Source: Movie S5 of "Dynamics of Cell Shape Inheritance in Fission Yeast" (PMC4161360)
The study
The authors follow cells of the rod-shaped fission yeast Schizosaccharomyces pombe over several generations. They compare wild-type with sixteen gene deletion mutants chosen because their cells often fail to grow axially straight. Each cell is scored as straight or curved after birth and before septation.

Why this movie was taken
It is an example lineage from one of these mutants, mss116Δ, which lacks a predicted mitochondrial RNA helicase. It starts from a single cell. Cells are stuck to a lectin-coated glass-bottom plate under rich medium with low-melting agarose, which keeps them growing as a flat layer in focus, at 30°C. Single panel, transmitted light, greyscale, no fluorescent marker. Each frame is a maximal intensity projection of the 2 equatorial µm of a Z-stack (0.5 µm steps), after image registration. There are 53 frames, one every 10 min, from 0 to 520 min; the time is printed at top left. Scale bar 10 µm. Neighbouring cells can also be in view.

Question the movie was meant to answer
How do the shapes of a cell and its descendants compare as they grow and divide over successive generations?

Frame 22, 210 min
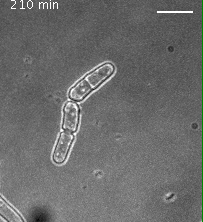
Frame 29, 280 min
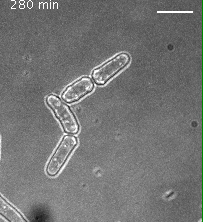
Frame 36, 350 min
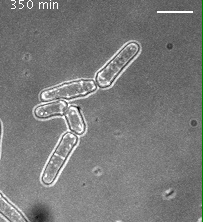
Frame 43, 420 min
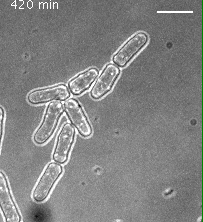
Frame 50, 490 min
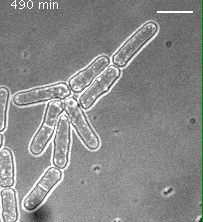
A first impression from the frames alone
Septa sit slightly toward the new end, so the old-end daughter is born longer. By-eye measurement puts the septum a little off-centre in the same direction in essentially every division where end age can be traced. The half carrying the mother's old end is longer, roughly 52-56% of cell length. It is clearest in the upper cell (210 min), straight sister (350), outer upper cell (370), bent V limb (490), wedged cell (500) and the V's neighbour above (520), and near equality in the lower cell (190) and outermost lower cell (490). The notes call these septa mid-cell. From other work, the nucleus and the Pom1/Mid1 system centre the division plane, and strongly one-ended growth with defective Pom1 shifts septa toward the non-growing end. Here growth is mostly old-ended, so a mild version is possible. Alternatively, the old-end half is narrower and the halves are equal in volume.

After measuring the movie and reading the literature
Old-end half is longer, probably not bigger
In one family of mutant fission yeast, the half of each dividing cell with the older tip was longer in 12 of 12 divisions, but it was also narrower in 11 of 12, so on average the two halves had roughly equal estimated volume; whether the mutation adds to this is not settled.

What could not be tested comes first. The cause of the offset, nuclear position, Mid1 and Pom1, and true volume cannot be read from a flat transmitted-light film, and each strain is one lineage. A like-for-like wild-type test, run late, went partly against my first reading.

Fission yeast have an old end, carried from the mother, and a new end made at the last division. The first reader saw septa nearer the new end in this mss116Δ family. That is confirmed: the old-end half is the longer in 12 of 12 septa of known end age, on average 0.530 of cell length (SD 0.015), though 3 of 12 are within 0.02 of the middle and one is central. The 8 of 8 cells with clean tips agree.

Is the longer half also bigger? Probably not. It is narrower in 11 of 12 cells, and its mean volume share is 0.491, above half in only 5 of 12. Four of four plainly unequal pom1Δ divisions remain unequal in volume by the same method. But equality is shown only within about 0.03, and 5 of 12 cells fall outside 0.02. A second edge rule, which misplaces touching tips, gives area 0.532 and volume 0.519. So the size result depends partly on the edge rule.

I do not claim that the plane is placed to balance volume. Volume share varies more than length share, the width ratio does not predict the offset in single cells, and tip1Δ has an equally narrow old half (7 of 8) without a length offset (2 of 8).

Is it special to the mutant? Open. Wild type has the narrower old half in 12 of 12, with a weak, mixed length offset: 8 of 12 by one rule, 6 of 12 by the other. With the same rule in both films, mss116Δ is higher in length (p=0.050 dark ring, p=0.012 edge). Volume does not differ by the more trusted rule (p=0.36) but does by the other (p=0.015). Contrast differs between the films, so a small mutant excess is neither shown nor excluded.

The source text, Figs 1, 2, S1, S3 and Table S3 do not sort lengths by end age. The nearest paper opened reports about 5% asymmetry in wild type and about 15% in two mitochondrial mutants, without end age in the passages read. What is left as new is modest: a consistent direction by end age with a width difference, in one family. More lineages, one imaging setup and a nuclear marker would decide it.

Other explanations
1. Mild shift of the septum toward the new end, larger in mss116Δ than wild type (about 25%). For: measured by the same rule, length share is higher than wild type: 0.530 v 0.512 (p=0.050, dark ring) and 0.544 v 0.518 (p=0.012, edge); by the edge rule area (p=0.008) and volume (p=0.015) differ too. Against: by the dark-ring rule area (p=0.17) and volume (0.491 v 0.479, p=0.36) do not differ, and the edge rule is the one that fails at tips in this movie; imaging contrast differs between the movies; one lineage each. My earlier non-significant comparison (p=0.19) mixed two rules and is superseded.
2. Edge error at new tips, which touch the sister (about 20%). For: values change with edge rule. Against: 8 of 8 clean-tip cells, 3.35 px needed, and tip1Δ by the dark-ring rule gives 0.500.

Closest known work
Nearest opened: PMC10112971: wild type has about 5% median asymmetry at division, and mitochondrial-form mutants dnm1Δ and mmb1Δ about 15% in length and area. Same: small wild-type asymmetry, division symmetry affected in mitochondrial mutants. Differs: not sorted by end age in the passages read. PMC4232767 (opened): old- and new-end daughters look different, birth scars lie nearer the new end; no half lengths or volumes. PMC5478097 (opened): new-pole cells inherit more old side wall. PMC8331232 (opened) and PMC5863765 (opened): other end asymmetries; cell shape and ring position. PMC4161360 is the source. PMC6345630 and PMC4425460: abstracts only. Left as new: only the direction by end age (12 of 12) with the width difference, in one lineage.

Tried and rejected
Withdrawn from the first version: that wild type is like mss116Δ (that test mixed edge rules), and that the septum is placed to balance volume (counts and SDs speak against it). First tracing followed background; a check failed on a code error; a check latched onto neighbours' walls; a check is the one used. The dark-ring rule on wild type was run without inspecting overlays and its cells have a different contrast. Wild-type founder (frame 13) and the out-of-focus lower cell left out. Two tip1Δ overlays are visibly off (t11 frame 42, t10 new end), so its volume mean is approximate. tea4Δ end age was ambiguous.

